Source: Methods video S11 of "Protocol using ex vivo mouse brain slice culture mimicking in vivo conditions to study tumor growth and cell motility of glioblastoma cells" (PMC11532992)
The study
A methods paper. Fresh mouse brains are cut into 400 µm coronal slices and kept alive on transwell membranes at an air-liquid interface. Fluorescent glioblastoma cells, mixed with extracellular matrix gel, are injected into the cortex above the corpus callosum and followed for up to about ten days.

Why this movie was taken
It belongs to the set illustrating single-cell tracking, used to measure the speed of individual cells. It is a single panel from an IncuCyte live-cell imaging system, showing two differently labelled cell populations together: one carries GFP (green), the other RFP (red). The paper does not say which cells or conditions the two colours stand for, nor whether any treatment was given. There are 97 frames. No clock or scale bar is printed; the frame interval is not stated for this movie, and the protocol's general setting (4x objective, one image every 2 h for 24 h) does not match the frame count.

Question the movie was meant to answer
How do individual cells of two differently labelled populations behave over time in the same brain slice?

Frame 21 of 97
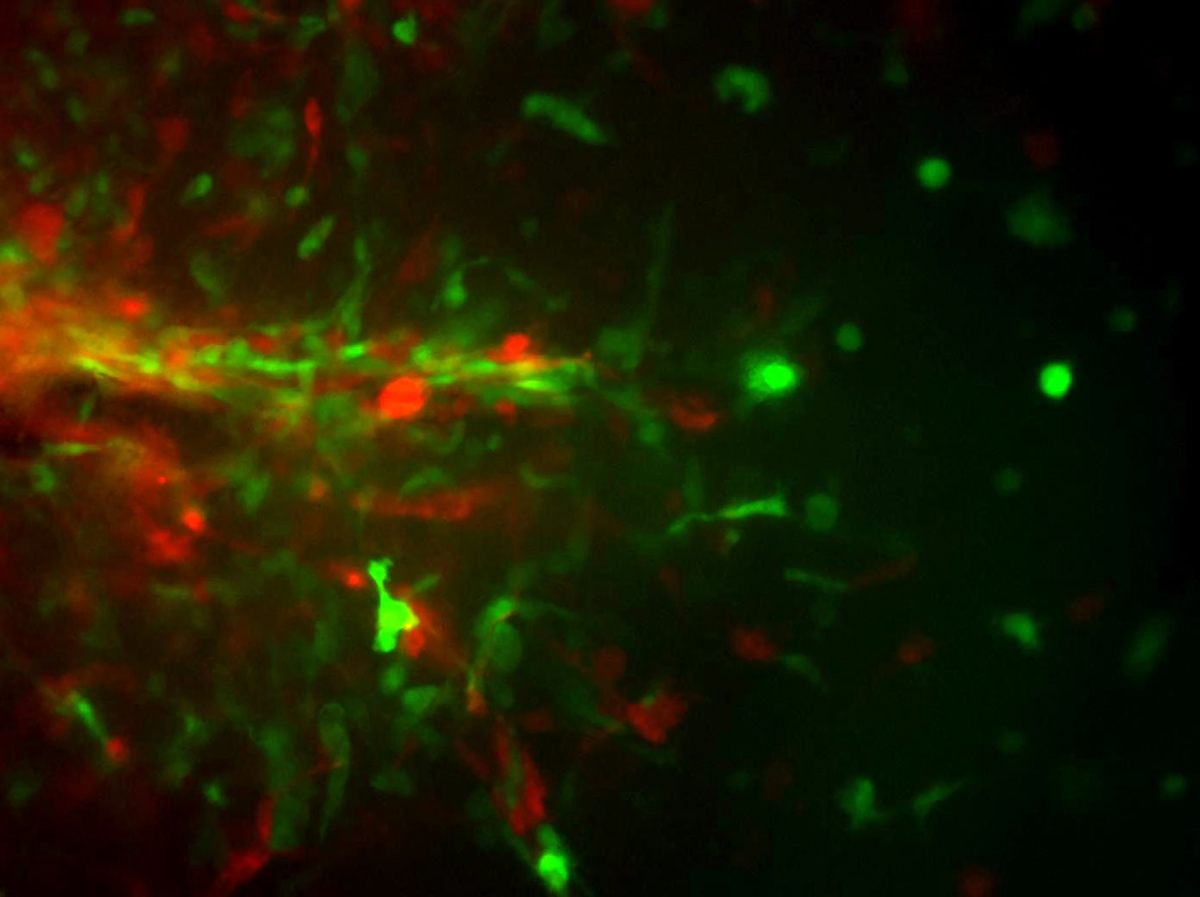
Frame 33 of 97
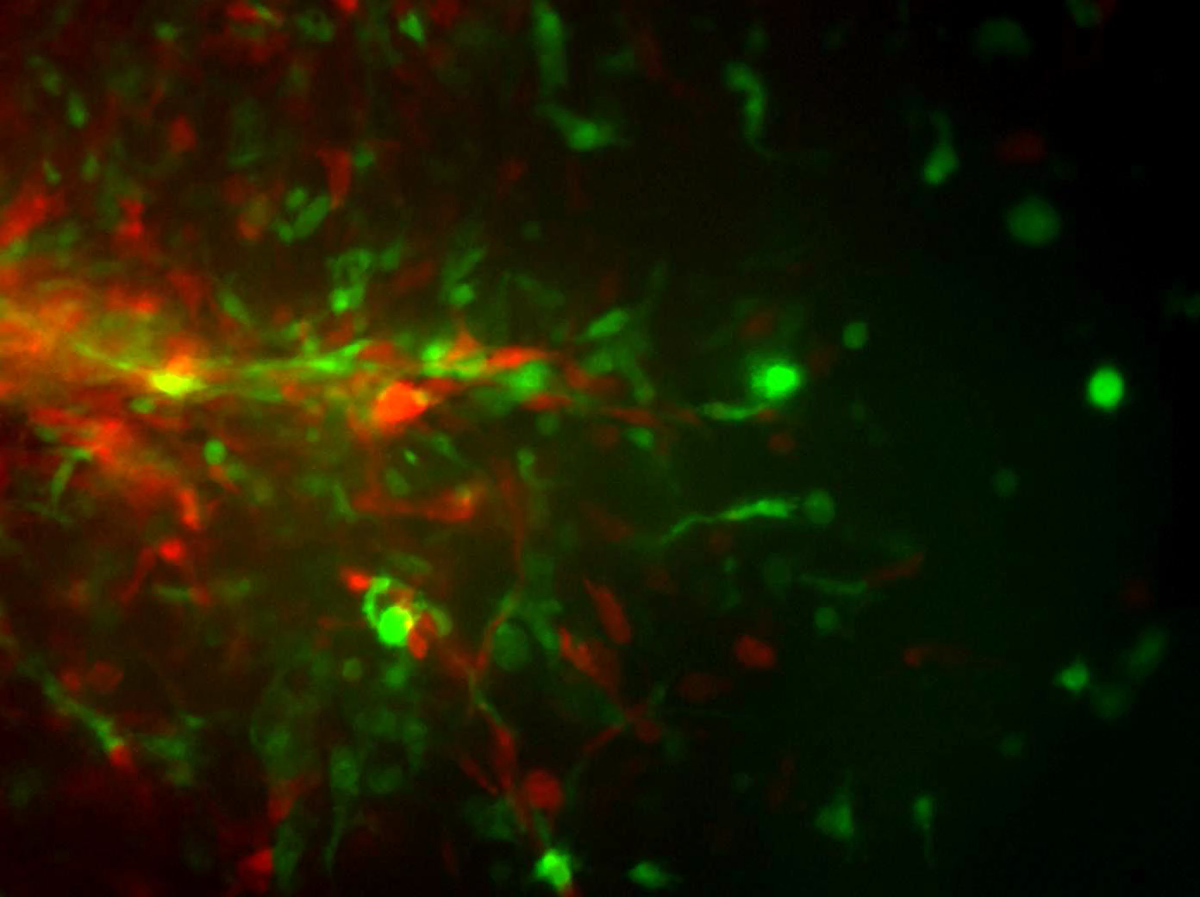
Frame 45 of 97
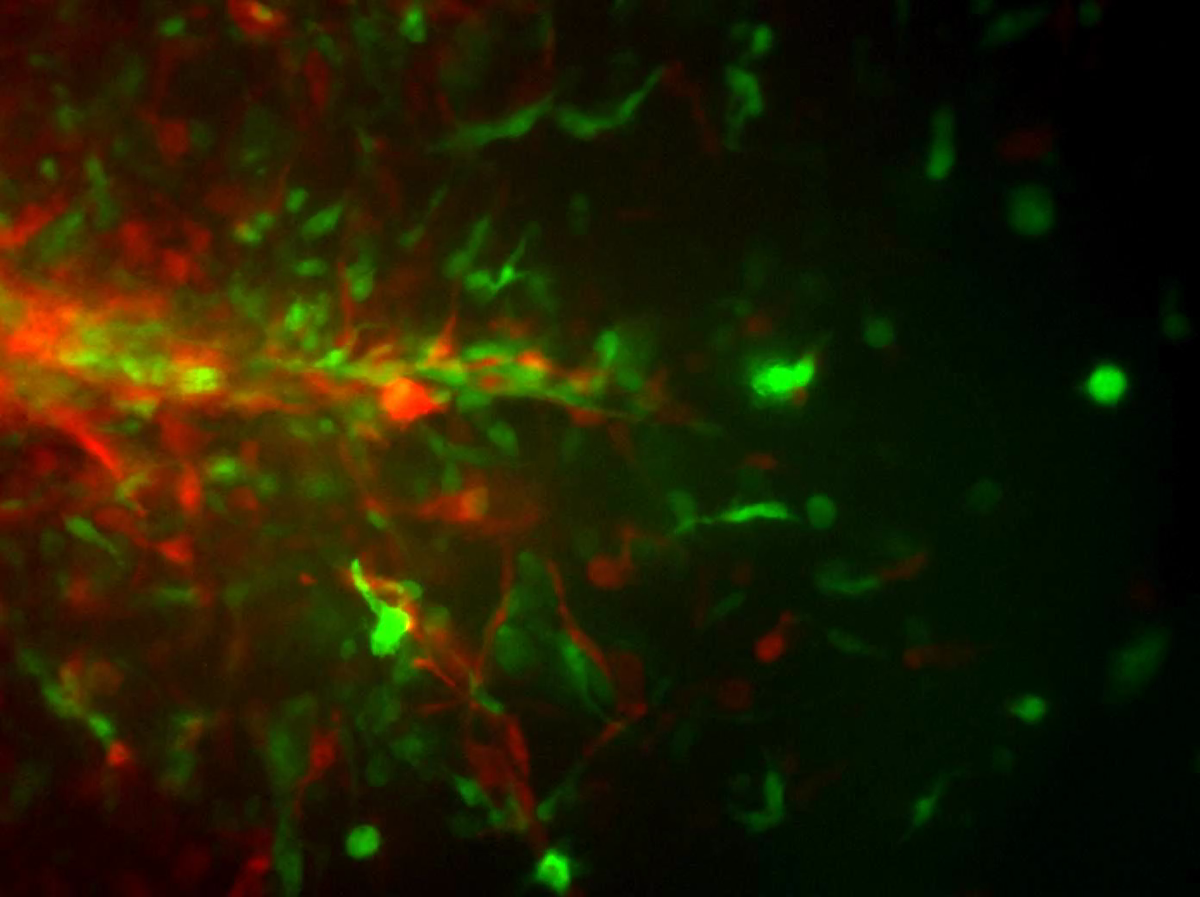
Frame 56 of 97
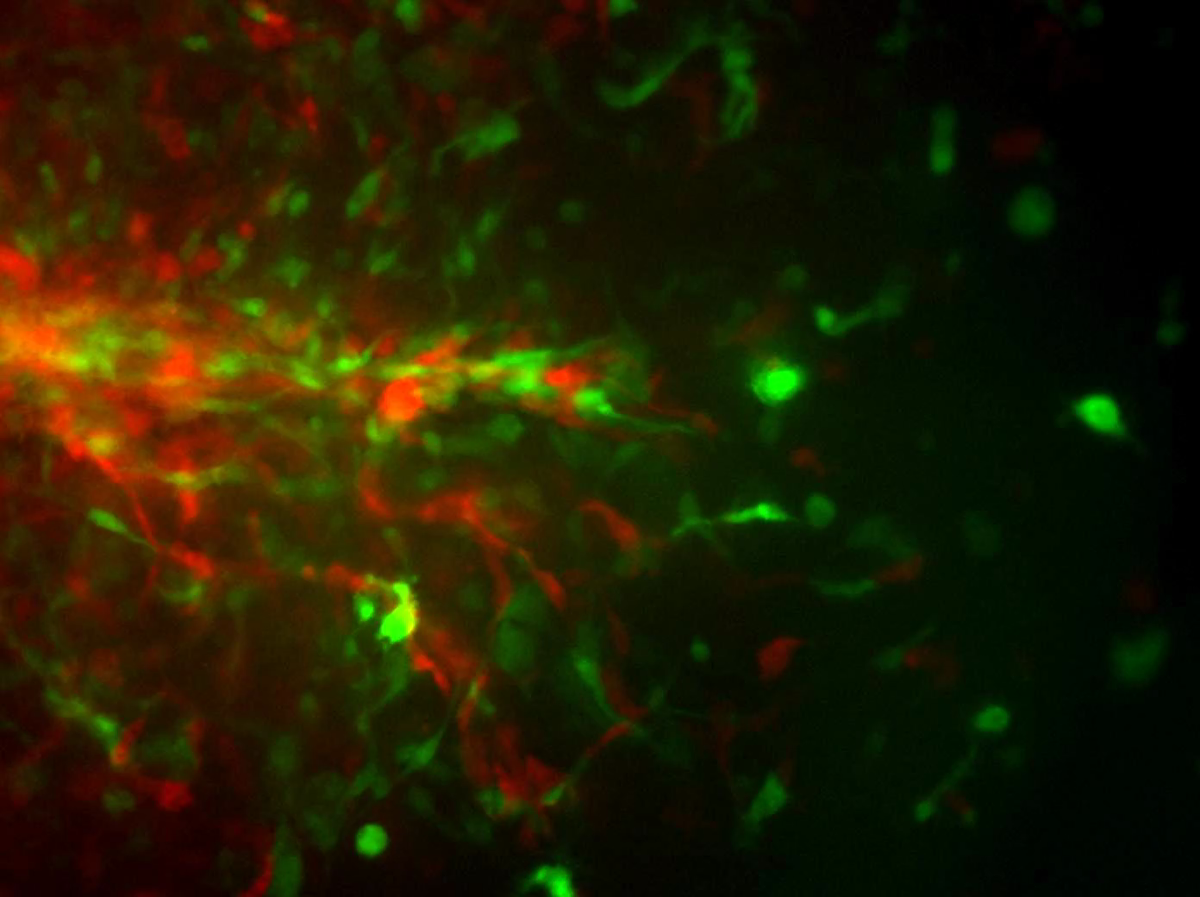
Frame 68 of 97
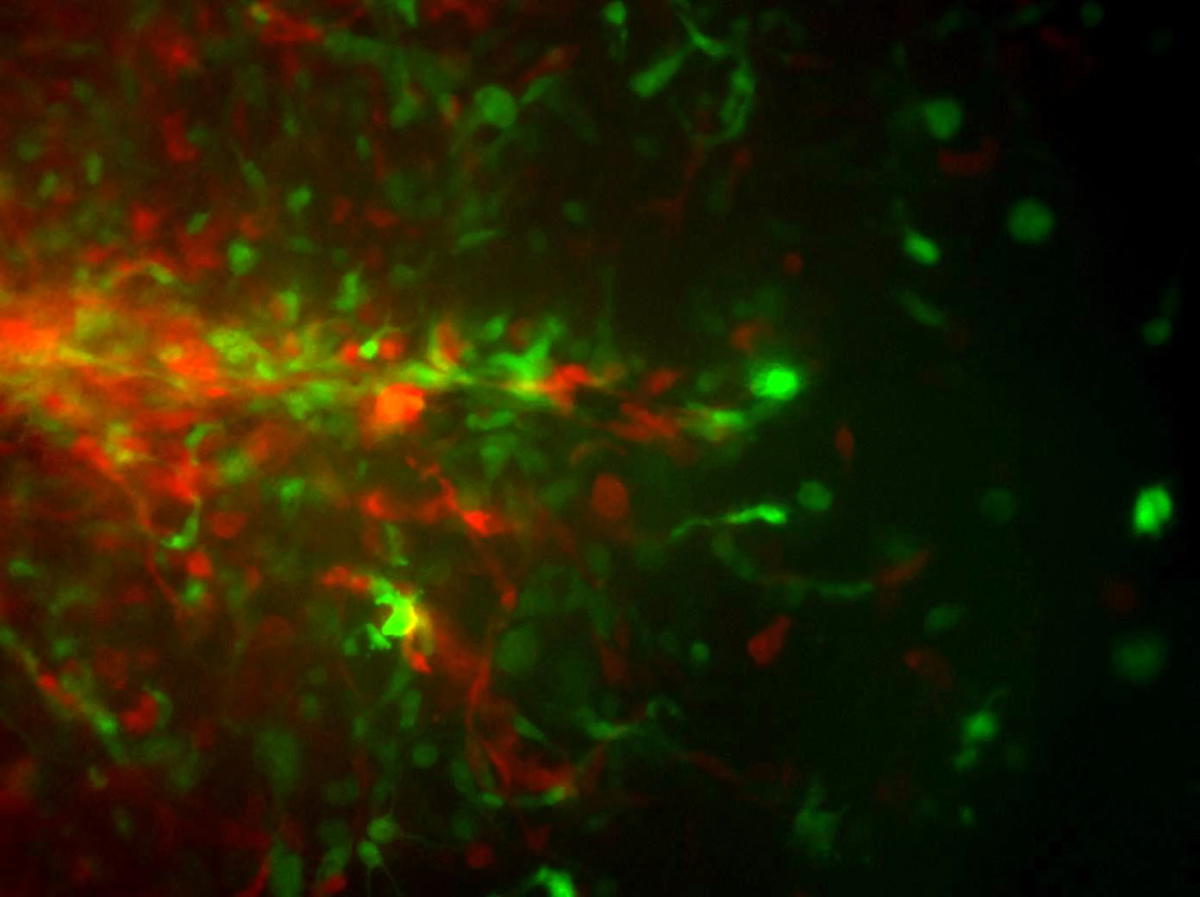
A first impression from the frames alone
An anchored GFP cell repeatedly reaches toward the same RFP bulb, which then changes. The arms do not look random. Around frames 21-28, 33-36, 44-47 and 55-69 the GFP cell sends an arm toward the same RFP bulb and thin RFP process, overlying it in projection. The bulb is compact and in place through about frame 36. Around frames 39-47 it stretches, and a smaller RFP spot appears farther out. The notes call this cycling without travel and do not identify a recurring target. Inference: the GFP cell may be using the RFP process as a track, testing an adhesive contact, or pulling off pieces (trogocytosis). Both may also simply follow one unlabelled vessel or fibre.

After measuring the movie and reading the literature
Green cell's arms cross a red bulb
One bright green cell stops beside a red cell and its restless arms repeatedly cross a nearby red bulb, but only 28 of 83 arms point at the bulb, which is not clearly more than chance, and the movie cannot show that contact made the bulb stretch.

Limits first: this is one green cell and one red bulb in a single-plane movie. Depth, uptake and cause cannot be tested, no matched cell was measured, and the test of aiming went against the claim.

A very bright green cell crawls up to a red neighbour in frames 1-15 and then stays put, waving arms and separating small green pieces. Up and to the left lies a compact red bulb, joined at frames 6-10 by a thin process to the neighbour. The first reader saw arms return to this bulb and then saw it change.

The overlaps are real. There are three or four bouts, depending on whether detached pieces are counted. Drift and bleed-through do not explain them.

Aiming is not shown. Only 28 of 83 arms in frames 21-69 lie within 30 degrees of the bulb, and 20 point downward. Turning the whole set does as well 15-16% of the time, while a simulated set with half its arms aimed would stand out. Tips do not land on redder places. Neighbouring frames are not independent, and the cell sits close enough that any up-left arm crosses the bulb.

Timing is unresolved. I first measured the arm as withdrawn when the bulb began to stretch. Including detached pieces, it was only 0-9 px away in frames 35-39, depending on threshold. The bulb is longest in frames 41-46, when overlap is greatest, which fits contact. It also fits a red cell refilling its own process: only the end toward that process moves, a dimmer extension of the same length existed at frames 7 and 10 with the green cell 43-59 px from the bulb, and 41% of 286 other red-blob measurements changed length strongly (16% lengthened). The outer spot brightens in place with a dark gap beside it, so it is probably a separate object coming into focus.

Nibbling has little support. Red inside the green outline rises with the red around it and on the side facing the neighbour.

The other movies opened are green only; shape-changing bright cells occur there too. The source caption and the figures opened do not address contacts. The nearest known result is zebrafish microglia repeatedly touching glioma cells. What is left as new is one descriptive case. Confocal depth and a microglia marker would help decide it.

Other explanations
1. Arms guided by, or adhering to, the RFP process: about 0.2. For: frames 40-46 arm along it and bulb longest during the greatest overlap. Against: rotation test 0.15-0.16, tips not on redder places, 2 of 24 late arms toward the bulb. One cell cannot separate weak guidance from crowding.
2. Trogocytosis: about 0.05. For: red inside the GFP outline rises from 26 to 130, and bleed-through is small; a dim red patch lies inside at frames 20-23 (a check image). Against: the rise follows surrounding red (r = 0.78) and lies on the side facing the RFP cell (218 against 73 at frame 97), as overlap would give. No punctum was followed moving with the cell; the outer spot has no bridge to the bulb.
3. Shared unlabelled vessel or fibre: compatible with the best explanation, untestable here.
4. GFP cell is a host microglia or macrophage carrying GFP: about 0.25 as identity, not exclusive. It is brighter and more ruffled than most GFP cells; no marker.
5. Pure artefact: below 0.05. Drift and bleed-through are small; saturation and compression do limit the interior red reading.

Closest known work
Nearest: PMC5124743 (opened). Zebrafish microglia hold position against human glioma cells for over an hour, or repeatedly extend and retract processes onto them, without engulfing them. Same: repeated arm contacts on a labelled tumour cell. Differs: known microglia, confocal, contacts lasting minutes, several targets per cell.
PMC13728213 (opened): glioblastoma in brain slices over 4-6 days; branching cells and tumour-microglia contacts. No recurring target between two tumour colours in the passages read.
PMC6503361 (opened, keyword passages): migration measurements in slices; nothing found on contacts.
PMC2927909 and PMC7956485: titles and abstracts only.
Left as new: one descriptive example in a two-colour glioblastoma slice, with cell identities unknown and no demonstrated target.

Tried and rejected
My earlier statement that the bulb began stretching while the arm was withdrawn is dropped: it rested on ignoring detached arm pieces. The earlier count of exactly three overlap bouts is widened to three or four. Body centre and bulb tracking both jump in some frames, so a fixed bulb and a smoothed centre were used; the result held. Integrated bulb red was discarded because its background window is contaminated. The bulb's right edge depends on cutoff after frame 41 and under green overlap. Interior red as transfer and the outer spot as a shed piece were rejected. No matched negative cell for arm angles.

